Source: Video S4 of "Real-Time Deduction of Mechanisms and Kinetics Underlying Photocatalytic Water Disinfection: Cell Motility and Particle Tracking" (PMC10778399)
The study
The authors expose E. coli in water to UV-A light and titanium dioxide (TiO2) nanowires, a photocatalyst that generates reactive oxygen species when lit. They film the bacteria, track single cells to measure swimming, and compare this with plate counts of living cells.

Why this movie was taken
It is the "after" movie of the "clear control", in which cells received UV-A but there was no nanowire coating; treatment lasted 60 min. A companion movie shows cells before exposure. The cells are wild-type strain AW405, washed and suspended in deionized water at room temperature. Single-panel, unlabelled grayscale phase microscopy with a 10x objective and a CCD camera; there is no fluorescent marker. It is not stated whether this clip was filmed in the culture dish or in a tunnel slide. 150 frames; the frame interval is not given. Scale bar 10 µm. The paper does not identify the larger dark objects.

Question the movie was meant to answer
How do the bacteria move after UV-A exposure without photocatalyst, and what share of them swim rather than only jiggle by Brownian motion?

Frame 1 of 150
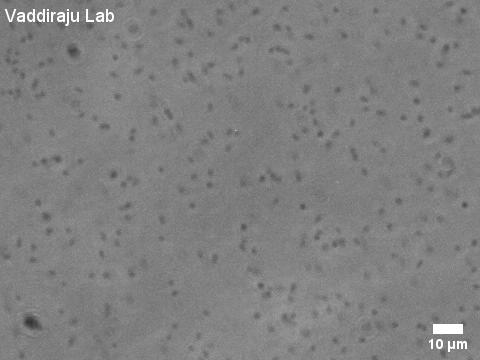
These are wild-type E. coli suspended in deionized water, already past 60 min of UV-A without photocatalyst. A healthy cell of this species swims by rotating several helical flagella, each driven by a motor in the envelope that protons turn as they flow inward. Counterclockwise rotation bundles the flagella for a run, and a switch to clockwise produces a tumble. With no nutrients in the water, cells must keep up that proton gradient by respiring internal reserves, so swimming reports on membrane and energy state. Elsewhere, UV-A has been shown to excite the cell's own flavins and porphyrins, producing reactive oxygen species that can damage respiration; this control asks how much motility light alone removes.

Several hundred cells appear as small phase-dark bodies, some sharp and others blurred, so they occupy different depths rather than one attached layer. Their retained contrast argues against widespread lysis, although an intact body may still be de-energized or unable to divide. Most lie singly; the pairs and short chains could be undivided sisters, adhering cells or chance overlaps. The two much larger dark objects are unidentified, possibly clumps or debris. Flagella are too thin to resolve here, and one frame cannot separate swimmers from cells jiggling by Brownian motion.

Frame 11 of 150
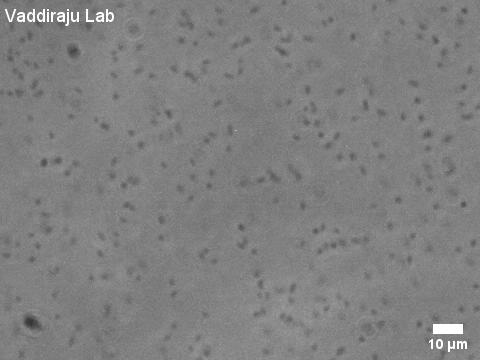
A minority of the cells are swimming. About one in eight of the bodies that can be followed travels 2–4.6 µm along a nearly straight path in these ten frames, roughly 0.3 µm per frame, while the typical body shifts only about 0.5 µm as water molecules jostle it. The swimmers head in different directions, so bulk flow is not carrying them; rotating flagellar bundles probably are, which means these cells still hold a proton gradient after UV-A. The split resembles other work on this strain, where track speeds fell into a fast, swimming group and a slow group read as diffusing, immotile cells (PMC4659942). The frame interval is unknown, so I cannot yet give a speed per second.

One close pair right of centre shows the difference: one member leaves its passive neighbour and runs about 4 µm downward. It comes to lie at one end of a row of mostly passive cells, while a second swimmer reaches the far end. That row therefore need not mean adhesion. The cells that only jiggle are not shown to be dead, since a cell can lose motor power yet stay viable.

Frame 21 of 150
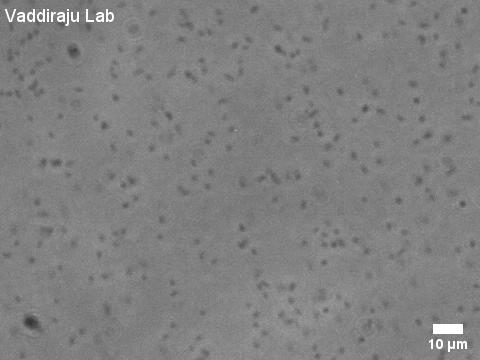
The suspension is a mixture of passive rods and steady swimmers: about one followed cell in seven covers 2–5.5 µm in these ten frames, while most stay within about half a micrometre of where they were. Diffusion alone gives that small spread, because each cell is struck independently by water molecules.

The row noted earlier breaks up because two of its members are swimmers. The lowest one and the cell at the far end move on about 4 µm each, downward and at the same pace as before, while the passive cells between them stay close together. Near the centre, a diagonal body opens into two about 3–4 µm apart as a swimmer slides down past a nearly still neighbour, which is not a division.

Both departing cells have kept one heading since the first frame. Persistence of this kind is what a flagellar bundle produces during a run, and their passive neighbours rule out local drift as the carrier. UV-A has therefore left working motors in some cells, though this clip alone cannot say whether it stopped the motors of the rest.

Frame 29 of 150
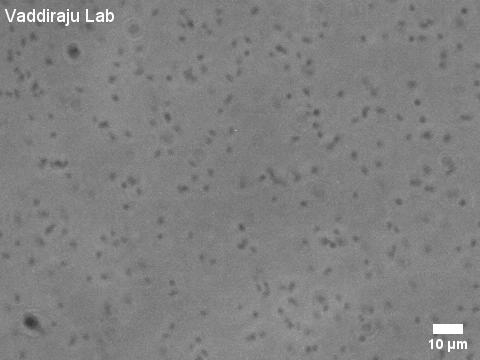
The swimmers keep running while the passive cells jiggle in place. Just beneath the small cluster right of centre, the cell that left the row moves on another 3 µm along the same line, and a second swimmer beside the cluster covers nearly 4 µm downward. Both have now held their headings for almost thirty frames, which diffusion cannot maintain, so flagellar thrust is the likely cause.

Between the cluster and the right edge, two more swimmers come in toward the cluster, each by about 3 µm, and one closes on a nearly still neighbour. Toward the right edge, bodies appear to turn from upright to flat, but at least part of this is two swimmers sliding past slower cells, so it is weak evidence for rotation of a single rod.

Approach and departure here mostly need only one active partner. A swimmer that passes over or under a passive cell looks briefly joined to it, so proximity does not establish adhesion.

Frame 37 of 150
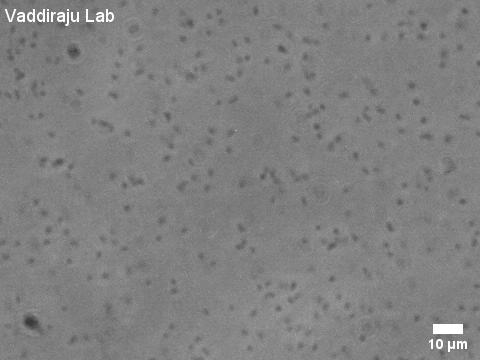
Swimmers keep passing through a mostly passive population. The clearest is a cell above the small cluster that travels up and to the left by about 3 µm in even steps. It can be followed back to the first frame, and has now covered about 13 µm on a nearly straight line. A passive neighbour would be expected to wander only about 1 µm in that time, so this is a run, driven by motors that still work after UV-A.

The same traffic explains the changing contacts. Between the cluster and the right edge, bodies that lay side by side open into separate cells because two swimmers leave on different headings. Just right of the cluster, a swimmer arriving from the right reaches a nearly still cell and the two appear as one compact dark body, by contact or by overlap in depth. Division would only add bodies, so joining alongside parting argues against cell separation, and the ease of both argues against widespread sticking.

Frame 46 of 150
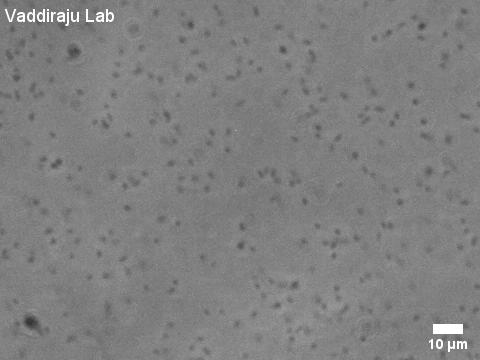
About one followed cell in seven is swimming, and several runs cross the area around the small cluster. A swimmer emerges from the cluster, so a diagonal body there swings upright and opens into two cells about 4 µm apart. Just to its right, the swimmer that had met a nearly still cell comes out on the other side, so the compact body separates sideways; the meeting was a passage, not a bond. Below the cluster, the cell that has been heading down since the first frame moves another 3.7 µm and has now covered about 18 µm, which only sustained thrust explains.

The other cells, including those toward the upper right that hardly shift while neighbours rearrange, are non-swimming. Their small irregular displacements are what diffusion gives over so few frames, so I need not suppose that they are attached. A nearby surface could slow them further, and one could anchor a cell whose motor still turns, so stillness alone does not show that UV-A stopped the motor.

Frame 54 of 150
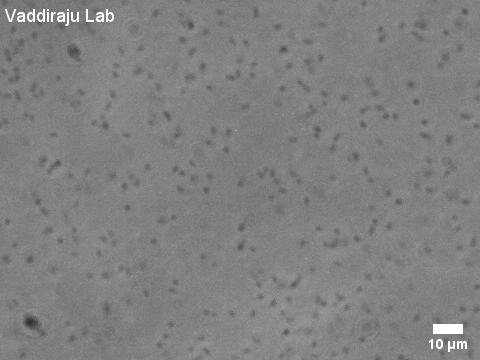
Several cells are swimming side by side with passive ones. Right of the small cluster, a swimmer leaves its still neighbour and moves about 3.4 µm up and to the left. The fainter cell it lines up with is a second swimmer moving the same way at the same pace, so the diagonal they form is two parallel runs, not a new contact.

Beneath the cluster, the cell that had just separated from it moves another 3 µm downward in even steps, while the earlier swimmer keeps ahead of it on a similar heading. Near the centre, a body to the right of a close trio sets off down and to the left, covering about 5 µm in eight frames, faster than most.

Swimmers can also change depth, fading or sharpening as they do. This matters for the swimming fraction: in one focal plane, cells enter and leave view by vertical motion, which shortens tracks and favours those that swim parallel to the plane.

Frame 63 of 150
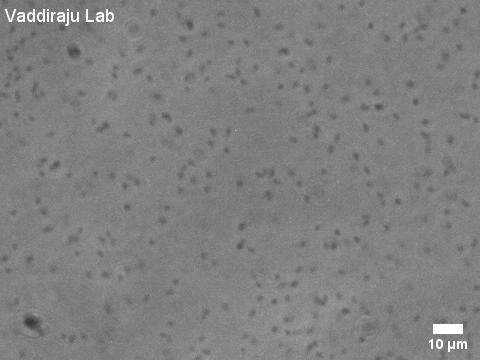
Swimming continues at an unchanged pace in about one followed cell in six. Below the small cluster, the cell that left it creeps on another 3 µm along the same line. Lower still, two swimmers converge from different sides on a nearly still cell, so bodies there merge and change shape. Near the upper right, a stacked pair widens from about 3 to 7 µm because one member swims straight up while the other stays, and left of the cluster another cell starts to climb, by nearly 3 µm.

These runs say something about energy. Standard motility buffers usually supply salts, a metal chelator and often an energy source, and washed cells in deionized water lack these. Cells that still run here must be keeping up a proton gradient from reserves, even after UV-A.

The majority that do not run may have lost that gradient, lost flagella to handling, or never swum well. The before-exposure movie is the essential comparison.

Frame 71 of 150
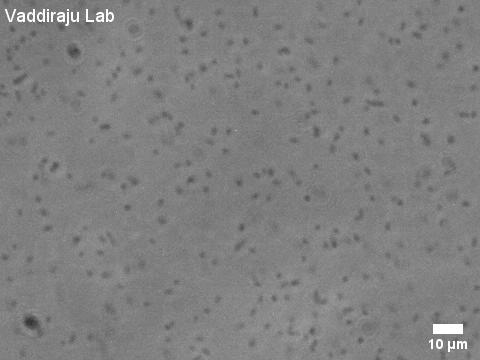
Swimmers pass one another and their passive neighbours without stopping. Right of the small cluster, two cells stacked less than 3 µm apart move off in opposite directions, one by almost 4 µm and the other by about 3 µm, and end well separated. Beneath the cluster, a dark body opens into two about 4 µm apart as a swimmer leaves the still cell it had reached. It is the same cell that left the row early in the movie, probably still on its first run.

In the upper right, a flat bar about 6 µm long forms. It is not one growing cell: a second cell climbs steadily alongside a body already about 4 µm long and comes into line with it. That longer body could be an undivided pair.

Even speed over such a distance implies steady motor torque, and so a fairly stable proton gradient in these cells. Phase contrast cannot show whether the non-swimmers beside them are de-energized or simply without working flagella.

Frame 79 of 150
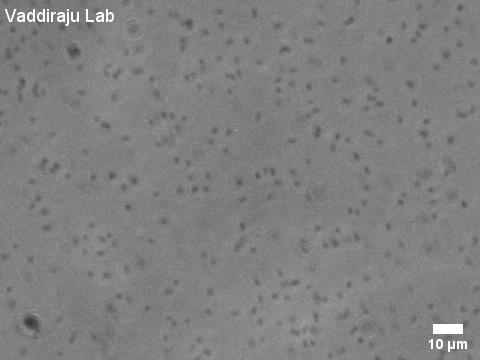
The runs go on, and most meetings involve one swimmer and one passive cell. The flat bar at upper right breaks up because the cell that had lined up beside it carries on upward, while the longer body stays where it was. In the lower half, left of the small cluster, a climbing swimmer closes on a still cell from about 6 to 3 µm. Nearby, an upright body opens as cells in it travel on up and to the left.

Passive cells offer a rough clock. In other work, a non-swimming E. coli diffuses at roughly 0.3–0.5 µm²/s, and near a surface somewhat more slowly. The passive cells here typically shift only about half a micrometre in eight to ten frames, so a frame probably lasts a few hundredths of a second. A swimmer covering about 0.35 µm per frame would then travel at roughly 10–20 µm/s. Reported mean speeds for this strain are 14 and 40 µm/s in different media (PMC4659942), so this would be normal or modestly slow swimming. The estimate depends on the assumed diffusion.

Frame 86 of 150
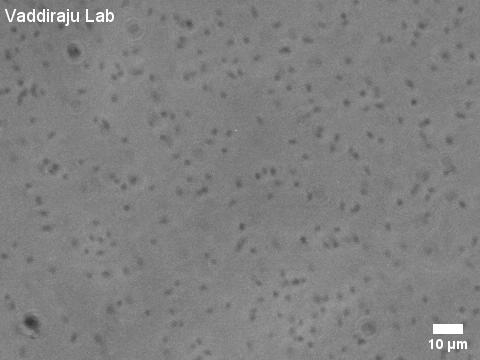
Swimmers continue to run past passive cells. Left of the small cluster, the climbing swimmer reaches the still cell, and the two overlap as one very dark body. Farther right, a swimmer leaves a nearly motionless cell, moving almost 4 µm up and to the right and widening the gap from about 2 to 5 µm. It had come from the cluster's side of that cell along the same line, so it passed its neighbour without being caught, and the partner's stillness rules out local drift carrying both.

Above the cluster, another swimmer moves about 3 µm up and to the left away from its companion. These paths keep their headings across several intervals, as a flagellar bundle would during a long run.

Contrast changes reversibly when cells overlap, tip or change depth, as in the dark body left of the cluster. Darkening or fading alone should therefore not be read as damage or lysis.

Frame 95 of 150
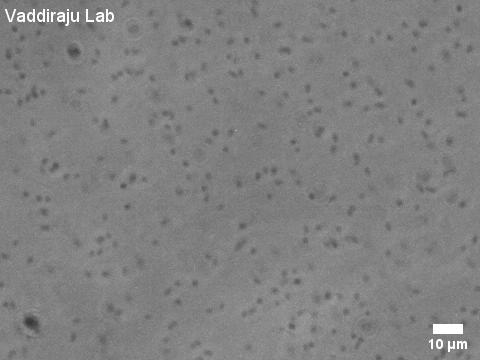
The contrast between swimmers and passive cells is plain. Left of the small cluster, the very dark body opens upright into two cells about 4 µm apart: the climbing swimmer has come out above the still cell and continues on its line. It passed through the meeting without sticking or turning back. Above the cluster, another swimmer moves about 4 µm up and to the left in even steps, and below and left of the centre trio a cell covers more than 4 µm down and to the left.

The trio near the centre keeps almost the same spacing and angle, as does the diagonal body to its lower left. These are non-swimmers: they show the small irregular shifts expected of diffusion, no smaller than those of other passive cells, so nothing requires them to be attached. Whether they lost motor power to UV-A, lost their flagella or had stopped earlier is not visible.

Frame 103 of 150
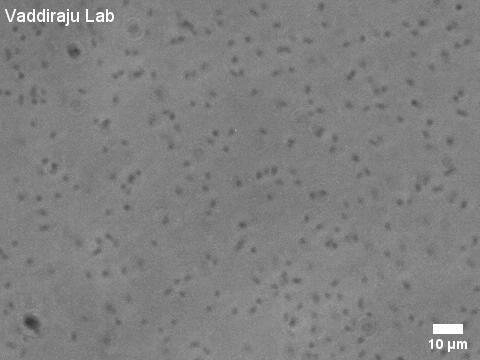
Independent runs cross the field in different directions, and about a fifth of the followed cells are swimming. Below and left of the centre trio, two swimmers approach and pass each other: one moves about 4.5 µm left and down, the other about 3 µm right and down. Their opposite sideways paths exclude a common flow.

Right of the trio, a swimmer closes on a nearly motionless neighbour, from about 7 to 3.5 µm. Above and left of the small cluster, the climbing swimmer moves another 4 µm away from the still cell it passed, widening the gap from about 4 to 7 µm.

The even steps are real motion, because the image grain differs from frame to frame and frames are therefore not blended. Pure diffusion would give irregular steps and reversals, as the trio and other passive cells show. Steady headings are thus good evidence for rotating flagellar bundles.

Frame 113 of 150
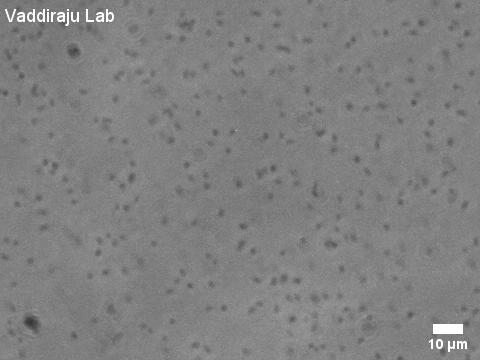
Swimmers passing still cells dominate the changes here. The pair right of the centre trio appears to turn from flat through diagonal to upright, but this is a swimmer moving about 4 µm up and to the left past a nearly motionless cell, so the quarter turn is not rotation of one joined body.

Below and left of the trio, the two swimmers that were crossing draw apart to about 9 µm. One covers 5.6 µm and the other about 4 µm, each keeping its heading. Right of the cluster, another cell climbs about 5 µm toward it from below, and above the cluster one moves almost 6 µm downward in ten frames. Runs of such different directions at similar pace point to separately driven motors.

The trio and the diagonal body to its lower left again stay put apart from small diffusive shifts, so the non-swimmers show no sign of regaining propulsion.

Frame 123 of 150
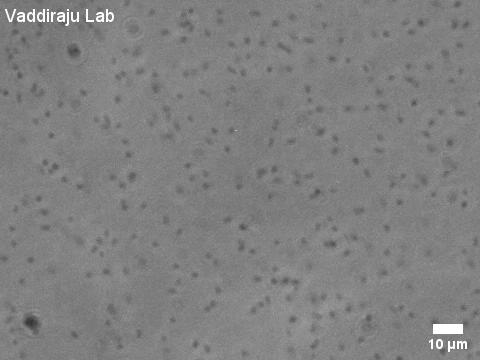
The swimmers hold their courses. The one that was passing the still cell right of the centre trio moves on up and to the left until the two lie about 5 µm apart, so what looked like a shared turn was a passage. Below and left of the trio, one of the two cells that crossed earlier runs about 3.5 µm toward a nearly stationary dark neighbour, closing the gap from about 9 to 5.5 µm, while the other covers another 6 µm the opposite way. Below the small cluster, a cell climbs almost 6 µm toward it.

Contacts fail to last mainly because swimmers keep going. Weak adhesion helps: E. coli surfaces carry negative charge, largely from lipopolysaccharide, and deionized water has few ions to screen mutual repulsion, so cells probably seldom come close enough to stick. The trio, again holding position, behaves as passive cells do and need not be bonded to a surface.

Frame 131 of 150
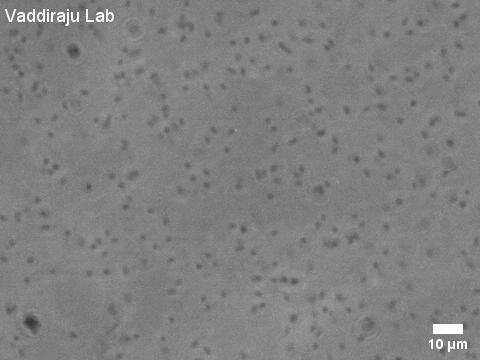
The proportion and pace of swimmers look unchanged from the last intervals, at about one followed cell in five. Right of the small cluster, a swimmer climbs more than 4 µm and joins passive neighbours as a dark clump, while a second swimmer comes down about 4.5 µm toward the same place. At lower right, the upper member of a diagonal trio swims about 3.5 µm up and to the left, leaving the other two.

Many runs are strikingly straight. In other work on this strain in bulk liquid, runs averaged 0.64 s between tumbles (PMC4659942), so a wild-type cell should turn often. Few turns may mean that this stretch of movie is short in real time, or that the cells swim near a surface, where E. coli tumbles less (PMC5082759). The bundles at least appear to be turning mainly counterclockwise. The non-swimmers show no abrupt reorientation that I can pick out, so stopped motors or missing flagella seem likelier for them than constant tumbling, but unresolved flagella leave this open.

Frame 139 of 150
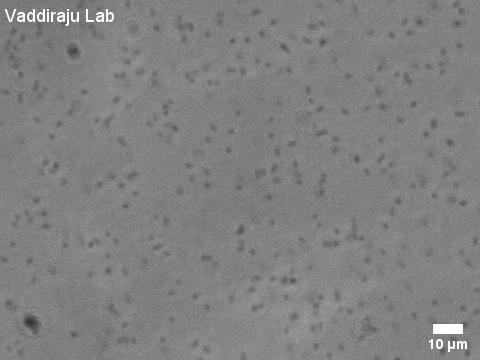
The clump right of the small cluster comes apart because a swimmer passes through it. The cell that climbed in during the last interval emerges from the top, so the clump loosens into an upright string of about three bodies, roughly 6 µm long. The second swimmer moves about 5 µm down past the same passive cells. Contacts here are made and broken by swimmers on the move, not by firm adhesion.

Elsewhere the runs continue in several directions, with the longest moves again close to 5 µm in eight frames, while the lower row keeps its order and line apart from small changes in spacing, as expected of mostly passive cells over so few frames.

Such crossings complicate the motility measurement. When a swimmer's image merges with a still cell, tracking can swap the two, making a swimmer seem to stop or a still cell seem to start. Counts of swimmers are more reliable than apparent starts and stops.

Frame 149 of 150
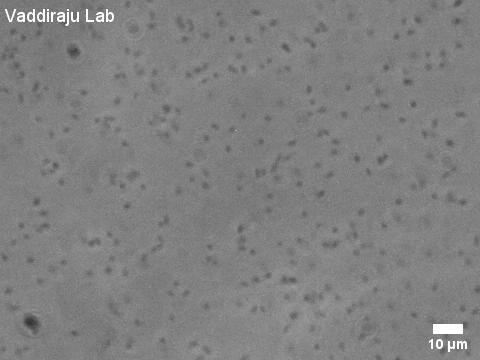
The clip ends with swimmers still running through a mostly passive population. The upright string right of the small cluster comes apart as its swimmer travels almost 6 µm farther up, leaving the passive cells behind. Above the short flat row, a cell moves about 3 µm upward. Farther right, two swimmers that have each run more than 35 µm converge on a third cell and appear as one dark diagonal body.

In the lower row only the close right-hand pair holds still; the left members shift into a diagonal, so the row was not bound together.

Overall, about one in six of the followed cells swims after UV-A alone, at a steady pace and in all directions, and the rest only diffuse. Light without photocatalyst has therefore not abolished motor power. The non-swimmers could be de-energized, without flagella or starved, and only the before-exposure movie can show how many were already so. Plate counts must decide viability.

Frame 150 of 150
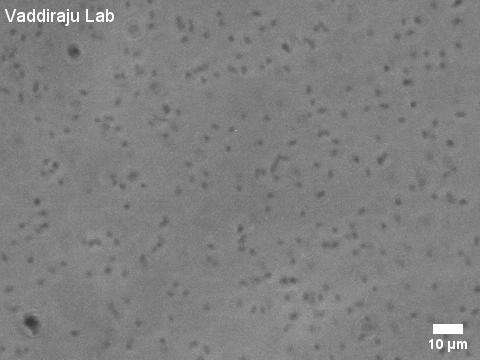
The cells do not visibly change state over this single step. In the lower right-central region, nearly every distinct body can be found again within about 1 µm, and the small differences come from jostling, tipping and shifts in depth.

This close match does not mean that nothing swims. The swimmers in this clip advance only about 0.35 µm per frame, hardly more than the apparent jitter of a passive cell, so one step cannot tell the two apart. They separate only over ten frames or more, when a swimmer's displacement keeps adding along one line while a passive cell's grows slowly and irregularly. By that test about one followed cell in six has been swimming, and nothing in this last step suggests that they have stopped. Why the others do not swim is still unassigned.

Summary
E. coli swims by using inward proton flow to turn its flagellar motors, so swimming reports on motors, filaments and membrane energy together. After 60 min of UV-A without photocatalyst, these cells form two groups. Most only diffuse, typically shifting about half a micrometre in ten frames. A minority swim along nearly straight paths at about 0.35 µm per frame, in all directions, and keep that pace from frame 1 to frame 150; several cover 35–50 µm. Their headings cancel and passive cells show almost no common drift, so flow is not carrying them. Many apparent meetings and partings are swimmers passing still cells, as left of the small cluster in frames 71–103 and through the clump of frames 131–149. Bodies stay phase-dark and similarly numerous, which argues against widespread lysis. Real times are not given, but passive diffusion suggests a few hundredths of a second per frame, so swimming at very roughly 10–20 µm/s.

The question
Largely answered for this clip. About 17–19% of the cells that could be followed were swimming at any moment, near 15% early and 20% late; the rest jiggled as Brownian motion predicts. The figure covers cells near focus, and merging images can swap or lose tracks. Measured the same way, the companion movie before exposure (identified from file order) has about 26–30% swimmers at a similar speed per frame. The number of swimmers in view is not lower afterwards (about 55 against 45), but there are roughly twice as many non-swimmers. UV-A alone therefore did not abolish swimming here. The lower fraction could reflect some loss of motility, or passive cells settling into the focal plane during the hour. In the movie taken as nanowires after light, the same tracking finds almost no runs, although nanowires are among the bodies counted there. Non-swimming does not mean dead, so plate counts are needed.

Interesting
First, the cells split into swimmers and non-swimmers rather than all slowing together: speeds cluster near zero and near 0.36 µm per frame. A graded loss of proton gradient should slow every swimmer, so damage may be all-or-none per cell, or the non-swimmers may have lacked flagella or energy beforehand; this is a guess. Flagellar staining and a membrane-potential dye on the same cells, beside dark controls, would separate these.

Second, runs are long and straight, with few turns I can confirm. Tumbles may be suppressed near a surface, as in other work (PMC5082759), or the clip may simply be short. Filming at a known frame rate, at several depths, would test this.

Third, swimmers pass still cells without sticking, as in frames 79–95 and 131–149. Charge repulsion in deionized water may help, but some contacts are only overlaps in depth. Adding salt while imaging in three dimensions would test it.

